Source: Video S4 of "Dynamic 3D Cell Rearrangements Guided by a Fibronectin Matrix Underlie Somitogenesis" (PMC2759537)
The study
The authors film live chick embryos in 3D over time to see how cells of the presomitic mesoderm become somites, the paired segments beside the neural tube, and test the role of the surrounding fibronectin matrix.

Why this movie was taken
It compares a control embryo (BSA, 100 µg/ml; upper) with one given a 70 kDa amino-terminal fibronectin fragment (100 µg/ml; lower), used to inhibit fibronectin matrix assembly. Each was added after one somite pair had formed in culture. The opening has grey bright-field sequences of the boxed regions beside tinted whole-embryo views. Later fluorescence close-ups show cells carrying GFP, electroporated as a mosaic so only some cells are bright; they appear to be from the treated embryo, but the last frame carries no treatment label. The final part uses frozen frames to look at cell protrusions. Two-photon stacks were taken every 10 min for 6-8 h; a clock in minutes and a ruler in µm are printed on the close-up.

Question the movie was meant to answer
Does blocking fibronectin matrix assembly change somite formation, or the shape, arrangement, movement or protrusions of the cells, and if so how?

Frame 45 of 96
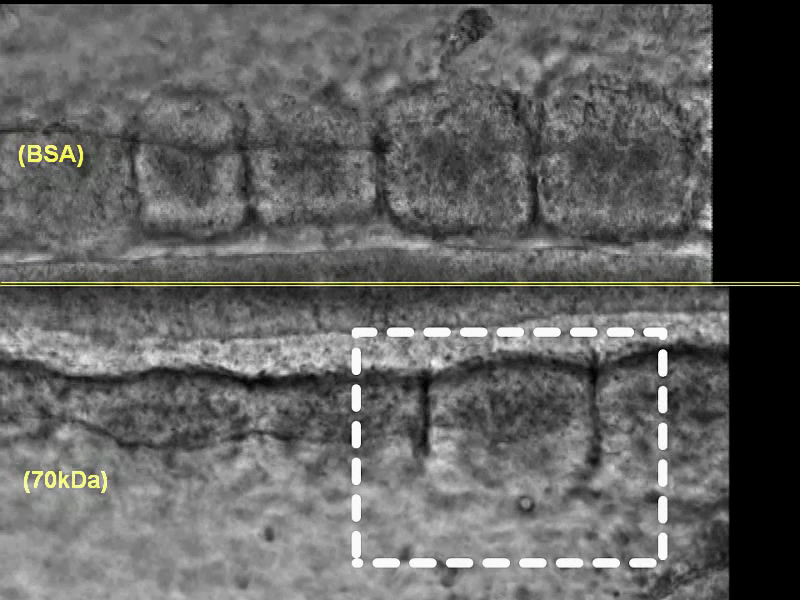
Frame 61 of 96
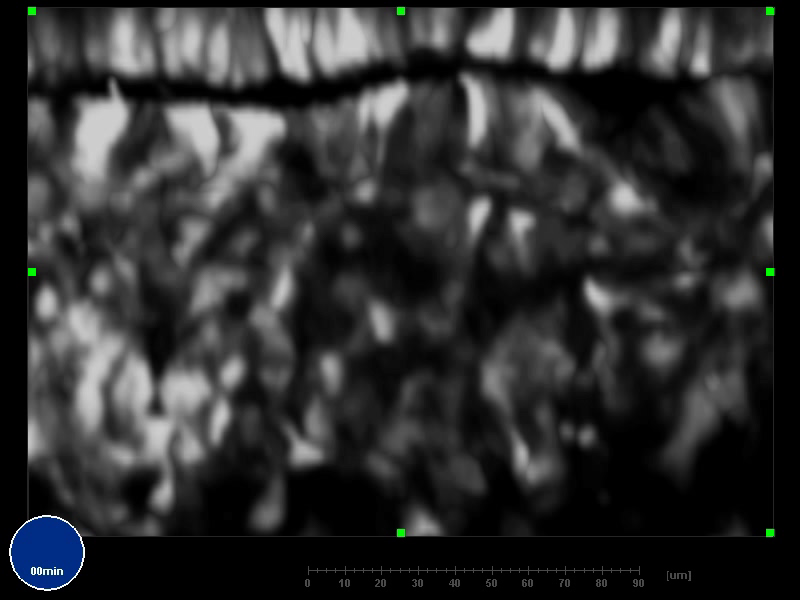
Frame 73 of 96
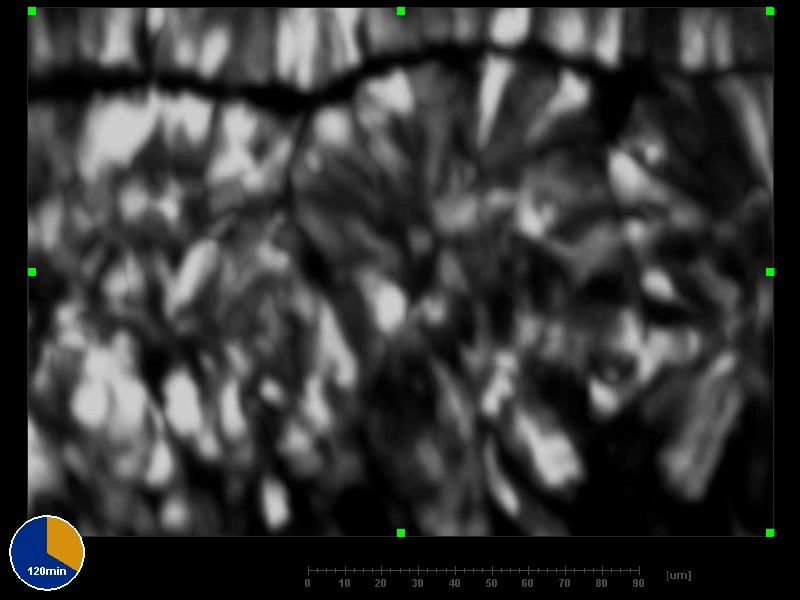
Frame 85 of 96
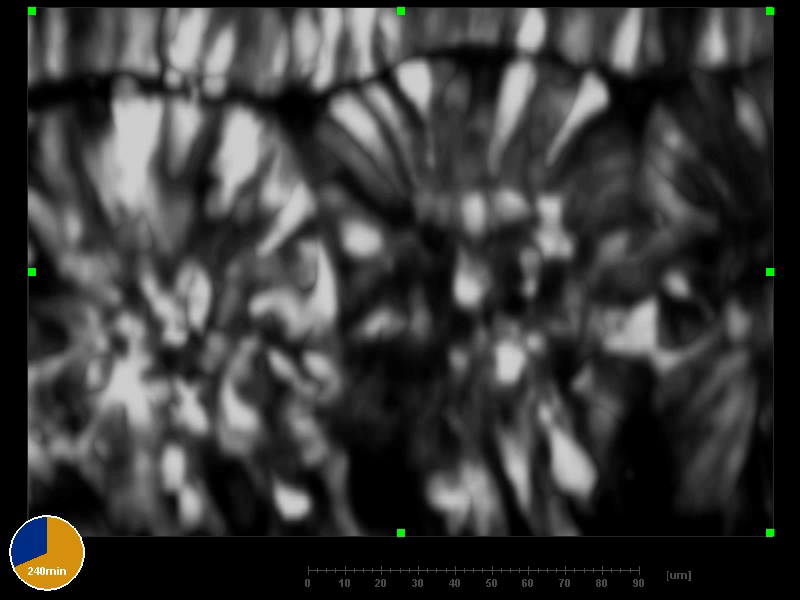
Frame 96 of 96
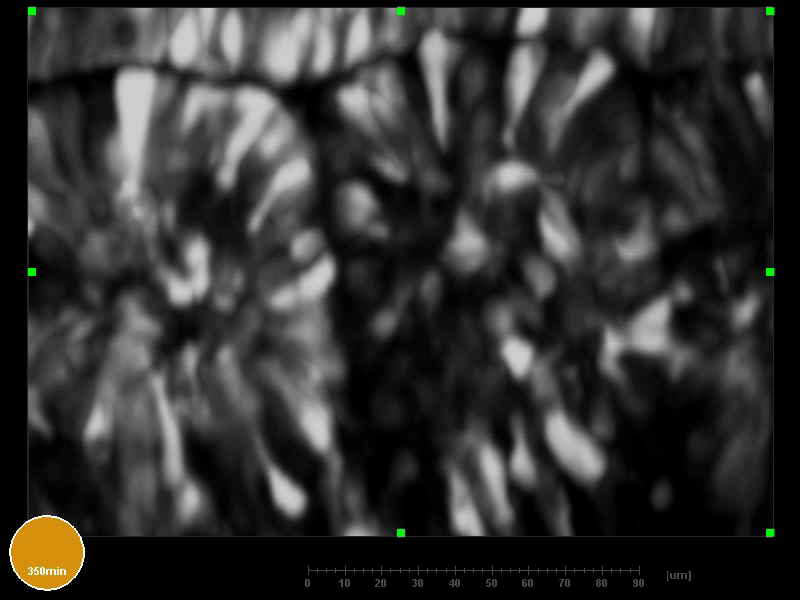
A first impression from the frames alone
The segment that loses its tailward boundary still seems to build a radial epithelium. Seen: in bright field the next boundary tailward of the last lasting cleft has a slit, then flattens. In the GFP close-up the block tailward of that same cleft gains tapered medial cells by 240 min, then lateral cells pointing to a core by 350 min. Inference: box position and the matching opening time of the cleft suggest these are the same segment, so cells may epithelialise around a core without a lasting tailward cleft. The treated defect would then be in separating neighbours rather than in polarising cells. Alternatively, the bright-field loss is partly a focus effect, which would weaken the movie's main contrast.

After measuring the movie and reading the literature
Rosette cannot be tied to the unsealed segment
In one chick embryo with blocked fibronectin assembly, cells gather into a partial rosette, but the movie does not show that this happens in the segment whose rear boundary faded: its own inset puts the rosette in the closed somite next door, while the timing argues the other way.

The question is whether, when fibronectin assembly is blocked, a segment that fails to cut itself off tailward can still arrange its cells into a rosette. The first reader joined two things in one embryo: a bright-field boundary that fades, and a GFP block that becomes radial. What is missing is proof that they are the same segment.

Each half is broadly there. Cleft C becomes a dark, lasting slit, while the next boundary, D, stays below about a third of that darkness. D's medial notch deepens to 12 px, then shallows to about 6. But the lasting cleft C also loses its notch while its slit remains, so part of the flattening is a change of level. In the close-up, the left block's radial index climbs from about zero to 0.31, above off-centre positions. The rosette is uneven: medial and lateral walls are ordered, rostral and caudal barely, and the field cuts the caudal wall. One untreated somite reaches 0.40 with all walls ordered. The reported delay of lateral cells is not supported.

The link is contested. Against it, the inset is the same cells as the last GFP frames (NCC 0.83), and in 5 of 5 frames fitted it puts the rosette centre at x=527-529, between clefts at 425 and about 592, with the faded strip out of view. The medial outlines favour this in 25 of 36 time points; 11 favour the first reader. For the link, timing: over the first 180 min the GFP middle notch rises like C (Spearman 0.80), not B (0.41), although the paper says the two channels were recorded together. The left block looks unsegmented at the start, and the inset's left boundary is weak. I put the closed-somite reading at 60%, the first reader's at 35%, another embryo at 5%. Only the raw stacks can decide.

Mechanism is untested here: no polarity or matrix marker appears in this movie. The source paper shows an incipient "s0" with ordered rostral but poor caudal cells and an N-cadherin basket open caudally, draws a disordered "s0" in its model, and labels its two-photon example "sI". It concludes that alignment and polarity fail too.

The broader idea is in print: in 70 kDa-expressing chick embryos, somite cells gathered ZO-1 apically as in controls, yet clefts were incomplete and somites fused or strung together (PMC9266262). What would be left as new is a live time course from one embryo, which this movie does not establish. Interest is low.

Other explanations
(a) First reader's reading: middle GFP cleft = C, left block = the strip with the faded boundary, inset misplaced by one segment. For: opening time, notch course 0-170 min (Spearman 0.80), unsegmented left block at 0 min, weak inset boundary near 440, 11 of 36 outlines. Against: inset position, 25 of 36 outlines, late notch depth. About 35%. Notch course after 180 min fits none of B, C or D (-0.20, -0.34, -0.32). Even if true, the close-up's left edge cuts off most of the caudal wall, and rostral and caudal sectors are poorly radial (0.12, 0.13), which does not favour 'separation fails, polarity spared'.
(b) The GFP close-up is another embryo. Against: the inset is this GFP series and its notches fit this embryo. About 5%.
(c) Flattening of D is largely focus or depth drift; compatible with the main reading and with (a). For: the lasting cleft C also loses its notch while its slit stays. Against: D never darkened as C did. About 60%.

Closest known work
PMC9266262 (opened; Gomes de Almeida 2022, overlapping group). Same: chick, 70 kDa fragment; somitic cells accumulate ZO-1 apically as in controls, yet clefts are incomplete, giving fused or connected somitic structures. That is the proposed idea, directly shown. With RGD, SII/SIII somites had polarised N-cadherin but incomplete clefts. Differs: fragment expressed after electroporation, fixed tissue. Left as new: only a live time course, and only if the segments are the same, which is not shown here.
PMC2759537 (opened; source): partial "s0" with an open caudal wall.
PMC3142108 (search opening only): mouse FN-RGE and alpha5 mutants arrest segmentation. PMC7109633 (search opening only): new boundaries in already formed somites under strain.

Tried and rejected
Whole-field template search of the inset gave NCC of only about 0.4 because the close-up overlaps part of the inset; partial windows, then a masked fit, solved it. Minimum-brightness paths for the middle boundary over time were uninformative because dim right-hand tissue competes. An automatic search for the final bright-field clefts returned only x=633, a script error, and was discarded; cleft positions come from tracking and inspection. 'Medial then lateral' was not supported. Notch timing went against the reading kept and lowered it from 70% to 60%. The GFP outline tracing slips at a few late frames. The control comparison is one somite at another scale and orientation, and one early zoom frame there (66) is still in a turning view.

